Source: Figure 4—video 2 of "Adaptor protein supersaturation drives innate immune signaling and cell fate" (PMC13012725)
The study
The authors ask how assembly of death fold domain proteins is powered in innate immune signaling. Here they use light instead of a natural ligand to trigger the pyrin domain (PYD) of the inflammasome receptor AIM2. In "opto-AIM2" the PYD is fused to the fluorescent protein miRFP670nano and to Cry2, a module that oligomerizes in blue light.

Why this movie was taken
It shows cells expressing opto-AIM2 with the point mutation F27G in the PYD, for comparison with a companion movie of the wild-type version. Cells received 10 s of blue (488 nm) light. The matching figure names human THP-1 monocytes; the movie caption does not name the cell line. Left (grey): opto-AIM2(F27G) fluorescence. Middle (magenta): Sytox Orange, a dye that enters cells whose plasma membrane is permeabilized. Right: bright field. The printed clock runs from 0.0 to 29.5 min; whether 0.0 min is before or after the pulse is not stated. Scale bar 10 µm.

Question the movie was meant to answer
After a brief blue light pulse, how does the distribution of the mutant protein change over time, if at all, and do the cells take up Sytox Orange?

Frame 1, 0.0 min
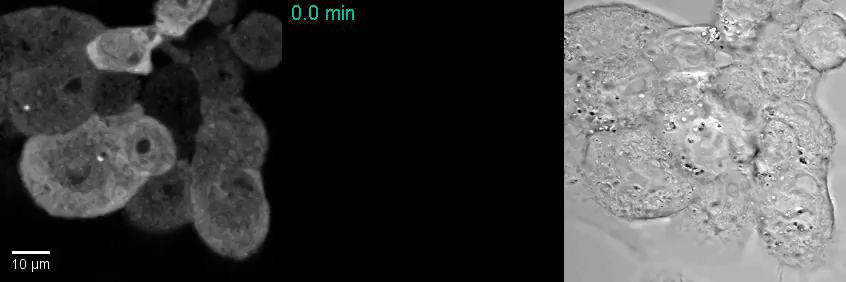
These cells carry a light-driven version of the first step in AIM2 inflammasome signaling. In native AIM2, a DNA-binding domain gathers receptors on cytosolic double-stranded DNA, and their clustered PYDs nucleate ASC polymerization. ASC then activates caspase-1, which cleaves gasdermin D to form membrane pores and cause pyroptosis. Here Cry2 replaces DNA as the clustering device, so the pulse tests what the PYD does once brought together. F27 lies in the PYD, and other work has implicated it in the contacts that build AIM2 filaments. F27G should therefore separate Cry2-driven clustering from the PYD's own assembly, with Sytox Orange reporting loss of membrane integrity downstream.

At this point the mutant is mostly dispersed: miRFP670nano fills the cell bodies fairly evenly, at levels that differ widely between neighbours, and at least one bright cell has a dimmer, probably nuclear, interior. Two cells already hold a small bright punctum, either pre-existing aggregates or early clusters, since this frame may precede or follow the pulse. No cell shows Sytox Orange, so plasma membranes are still excluding the dye, and bright field agrees, with granular cells keeping smooth, continuous edges and no ballooning. Whether these cells contain ASC or the rest of the death pathway cannot be judged here.

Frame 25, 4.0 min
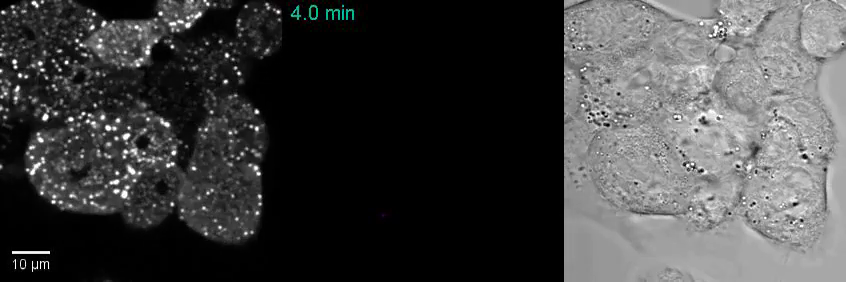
Blue light is clustering the mutant receptor through Cry2, and F27G does not prevent this step. By 0.5 min opto-AIM2(F27G) has left its even distribution for hundreds of small puncta in several cells. Neighbours that lag, including the bright upper cell and the lower right cells, follow by 1-2 min. Such speed across cells of very different expression fits Cry2 photo-oligomerization; in insect cells a single pulse clusters Cry2 within 30 s (PMC6406598). The 0.0 min frame therefore most likely precedes the pulse, making its two puncta pre-existing aggregates.

Puncta are most numerous at about 1.5 min. After this burst, change is slower: puncta become fewer and some larger, probably by collision and merging, though early dissolution could also reduce their number. A diffuse pool remains between them. Puncta alone do not show PYD polymerization. Cry2 reverts in the dark over minutes, so Cry2-only clusters should later dissolve, while self-sustaining PYD assemblies should persist. One tiny Sytox-stained speck sits at the lower margin of the large lower cell from 0.5 min, but the stain does not spread into its cytoplasm or nucleus, so it is probably debris. No cell body has taken up Sytox Orange, and cell outlines stay intact, so clustering has not yet led to membrane permeabilization.

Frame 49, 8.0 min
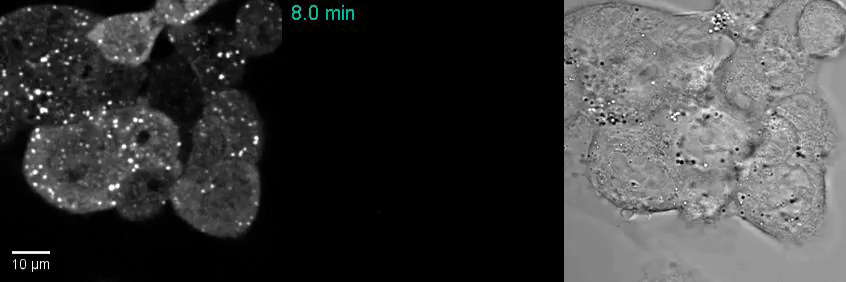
The mutant clusters are now coming apart, and opto-AIM2(F27G) is returning to the dispersed pool. From 4 to 8 min the puncta thin out gradually in nearly every cell, to a little over half their 4 min number across the field. The bright upper cell, one of the late starters, loses most of its brighter puncta and is becoming uniform again, and the lowest right cell also clears quickly. The cell above it keeps a row of puncta along its outer edge, and the dim upper left and upper right cells keep the largest share. Merging alone would leave fewer but larger puncta. Instead, the survivors are mostly no bigger than before, while the protein between them looks smoother and, in the large lower cell, about a fifth brighter. This favours the dissolution raised earlier, with some merging still possible.

The pace fits dark reversion of Cry2, which takes minutes, with the F27G PYD apparently unable to hold clusters together unaided. The larger puncta that persist, many in the peripheral cytoplasm, may simply take longer to disassemble. Cells still exclude Sytox Orange and show no ballooning, so this transient clustering has not permeabilized them.

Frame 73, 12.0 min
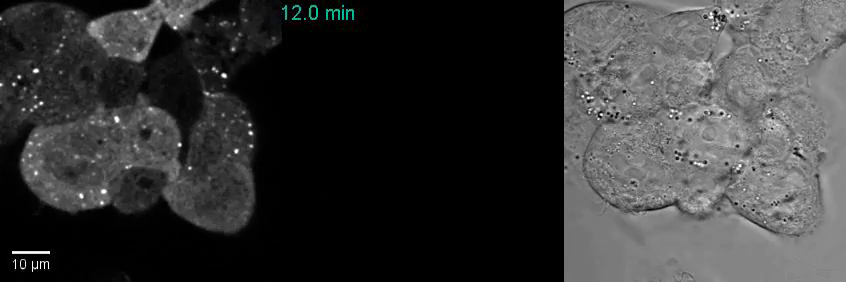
Opto-AIM2(F27G) continues to disassemble, and the larger clusters that lasted longest are now going too. Between 8 and 12 min the big lower cell drops steadily from dozens of puncta to roughly a dozen bright ones, mostly near its edge, and its cell body becomes smooth. The lower right cell is almost uniform again. The dim upper left cell still holds several bright puncta, so clearance does not keep the same pace everywhere.

The diffuse signal holds up or rises slightly as puncta vanish, which favours release of intact protein over degradation or bleaching, although slight focus shifts could hide some puncta. No surviving cluster visibly grows by recruiting the dispersed pool, as a self-templating PYD seed would be expected to do. The mutant assemblies therefore probably last only as long as Cry2 holds them together. Cells still exclude Sytox Orange and keep continuous outlines, so their plasma membranes remain intact.

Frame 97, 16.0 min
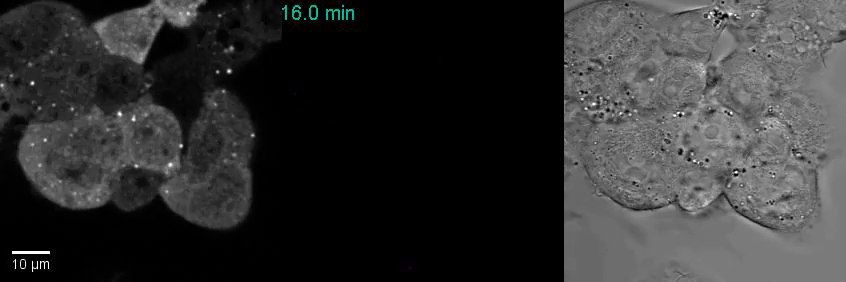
The mutant clusters are in the last, slow phase of disassembly, and opto-AIM2(F27G) is almost wholly back in the dispersed pool. Between 12 and 16 min the large lower cell loses most of its bright peripheral puncta. Those left are mainly small and dim, as expected if each cluster sheds subunits rather than merging. The dim upper left cell, which lagged earlier, is now clearing too, so its delay was in pace rather than outcome. A few bright puncta last at the large cell's upper border and in the upper right cells; these could be slow to dissolve or include pre-existing aggregates. Puncta change position between frames, so individual fates are uncertain, but the decline across cells is consistent.

Bright field shows rounded vacuoles becoming more evident in an upper right cell, of unknown cause. No cell body takes up Sytox Orange, so even this cell keeps its plasma membrane barrier.

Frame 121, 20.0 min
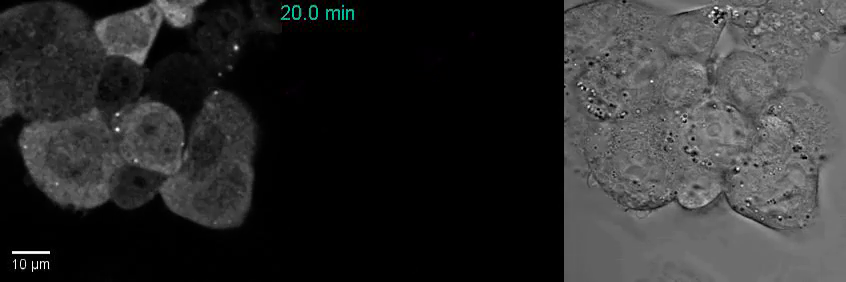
Opto-AIM2(F27G) has nearly completed its return to the dispersed pool, still with no sign of a self-sustaining PYD assembly. The dim upper left cell, among the slowest to clear, keeps one bright punctum to 19 min and shows none at 20 min. The large lower cell is left with a few faint ones. The exceptions are bright puncta at the border between this cell and its round neighbour, and a short string in the upper right cell. They do not visibly expand or seed new clusters, so they are probably stable aggregates or slow remnants. Focus shifts make individual puncta come and go, so the overall decline is the reliable evidence.

The clearer border shows that what I called one large lower cell is probably two. Its lower edge extends and withdraws thin folds, strongest at 18-20 min but already seen at 8 and 12 min, so they look like recurrent ruffling rather than a late response. The upper right cell stays vacuolated, its vacuoles changing in size and sharpness. Faint Sytox Orange appears from 17.5 to 19.5 min in the narrow gap below the bright upper cell, at the edge of a small granular body that carries receptor. It is probably a fragment with a leaky membrane; the cell bodies on either side stay unstained and do not balloon.

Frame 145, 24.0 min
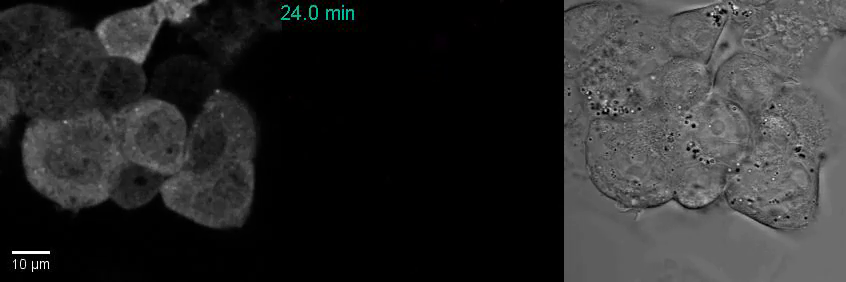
Opto-AIM2(F27G) has settled into a dispersed state like the one it started from, though dimmer, probably from bleaching or focus. Its diffuse signal holds nearly steady from 20 to 24 min, and no new wave of clustering follows. Reverted Cry2 probably leaves the mutant PYDs too weakly attracted to one another to reassemble, even in the brighter cells.

A few compact clusters survive, mainly around the round central cell, at its left border, right edge and lower border in turn. Clusters on opposite sides are present together at 20 min, so these are probably different clusters entering and leaving focus rather than one travelling around the cell. None visibly grows or recruits the surrounding pool. The brightest upper right punctum stays in place, weakens and is lost from view by 24 min, which could be slow dissolution or focus.

The lower-edge folds withdraw by 21-22 min, and new ones push out from 22.5 min. This reversible activity suits ruffling in a living cell better than progressive blebbing. A very faint Sytox Orange haze lies in the cleft beside the bright upper cell from 21 min, around a small dark granular body that shifts deeper into the cleft. Expressing cell bodies still exclude the dye and keep continuous outlines, so none has been permeabilized.

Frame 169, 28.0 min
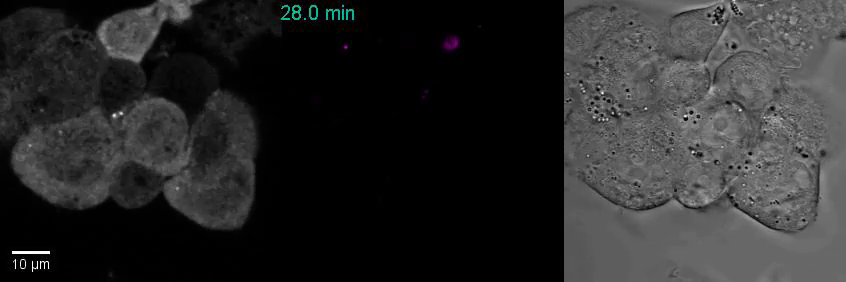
Opto-AIM2(F27G) stays dispersed, while strong Sytox Orange signal appears in an object that does not match an expressing cell body. It builds on the faint haze around the dark granular body in the cleft beside the bright upper cell, brightens about fourfold between 25 and 26.5 min, then levels off. The object is only about 4 µm wide, smaller than these cells' nuclei. A small receptor-bright body lies against it from about 26.5 min. It is probably a cell fragment or dying-cell remnant, possibly the leaky one glimpsed in the gap below at 18-19 min, which became more permeable or moved into focus. It could derive from an expressing cell, and part of a poorly expressing cell's nucleus cannot be excluded. Two tiny specks at 28 min look like debris. The expressing cell bodies remain unstained and do not balloon, so nothing links this uptake to the receptor.

Bright puncta return beside the round cell, and one shows briefly in the dim upper left cell at 25-25.5 min, so earlier losses were at least partly focus or movement rather than dissolution. No general reclustering follows. The lower left cell pushes out a rounded protrusion, largest at 25 min, and has largely withdrawn it by 28 min. Its left margin extends by about 3 µm, as in a living, motile cell.

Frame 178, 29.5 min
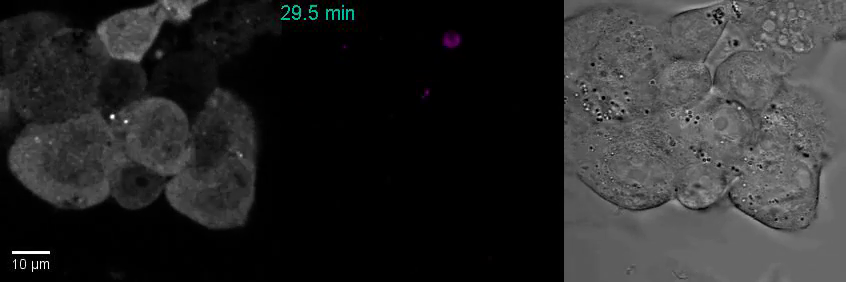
Opto-AIM2(F27G) ends the movie dispersed, so the pulse produced a reversible burst of clustering rather than a lasting assembly. The cells keep an even receptor signal over the final 1.5 min. The bright puncta beside the round cell separate, show as three at 28.5 min and then as two, and a few others appear near cell margins. They move or pass through focus without seeding wider clustering. The simplest reading is that Cry2 gathered the mutant and dark reversion released it because F27G probably weakens the PYD contacts needed for self-sustained growth. The wild-type companion movie supports this contrast: clusters form just as quickly there, the diffuse pool drains, many clusters last to the end, and cell bodies begin taking up Sytox Orange at about 5.5-6 min.

The Sytox Orange object in the cleft holds steady with a ring-like outline around its dark granule, and the tiny specks only fluctuate, while expressing cell bodies still exclude the dye. The upper right cell's vacuoles are large and prominent at the end. That cell also remains unstained, so vacuolation has not meant permeabilization.

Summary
In native AIM2 signaling, DNA gathers receptors so that their PYDs nucleate ASC, which leads to caspase-1 activation, gasdermin D pores and lysis. Here light-activated Cry2 replaces DNA. In other work F27G prevents the AIM2 PYD from self-aggregating and from nucleating ASC (PMC4646227). Opto-AIM2(F27G) began mostly dispersed, with two pre-existing puncta. It formed hundreds of small clusters by 0.5 min in several cells and by 1-2 min in slower neighbours, peaking at about 1.5 min. Numbers fell by about half by 8 min and by about nine tenths by 20 min. The punctate share of receptor signal dropped from about 24% to 2-3%, while total signal fell only about a fifth over the movie, so most protein was released rather than lost. A few puncta were left at 29.5 min. This timing fits dark reversion of Cry2, with no self-sustaining PYD assembly evident. Sytox Orange labelled a few specks and one small object in the cleft beside the bright upper cell, faint from 21 min and bright by 26.5 min. A faint signal in the gap below it at 17.5-19.5 min may be the same body. Expressing cell bodies stayed unstained and did not balloon.

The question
The movie answers the question clearly for these cells over 29.5 min. The mutant protein does redistribute, but transiently: it is dispersed at 0.0 min, clustered by 0.5-2 min, still punctate at 8 min, sparsely so at 16 min, and largely dispersed at 24 and 29.5 min. Expressing cell bodies take up no visible Sytox Orange at any time. The stained object and specks match no expressing cell body. In the wild-type companion movie clusters form as fast, about a third of the peak number last to the end, the diffuse pool drains, and Sytox Orange begins entering cell bodies at about 5.5-6 min. The comparison therefore supports F27G as the cause of both reversal and survival. It is one field each, at different expression levels, and lysis itself could drain the wild-type pool. Reversible opto-APAF1 clusters in another movie of this study also mostly dissolve by 13-16 min, which fits release by Cry2. ASC itself is not imaged.

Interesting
First, clustering did not simply follow expression. The bright upper cell clustered late and cleared early. At 8 min the dim upper left and upper right cells still held about half or more of their peak puncta, the brighter lower cells fewer. In other work Cry2 assembly is faster at higher concentration (PMC5482817), so light dose, protein crowding or disassembly machinery may differ here. I am moderately sure of the pattern, less so of its cause; per-cell tracking in 3D across expression levels and light doses would test it.

Second, a few puncta beside the round cell outlasted the rest, shifting or passing through focus without recruiting the pool. They could be misfolded aggregates, protein captured in vesicles, or slow remnants. That some persist is fairly certain, their identity unknown; FRAP, a second pulse, and p62 or LAMP1 labelling would separate these options.

Third, an upper right cell was vacuolated from about 14 min to the end yet excluded Sytox Orange. This could be swollen endolysosomes or macropinosomes, or stress unrelated to the receptor. A link is doubtful; dextran loading, lysosomal dyes and unpulsed controls would test it.

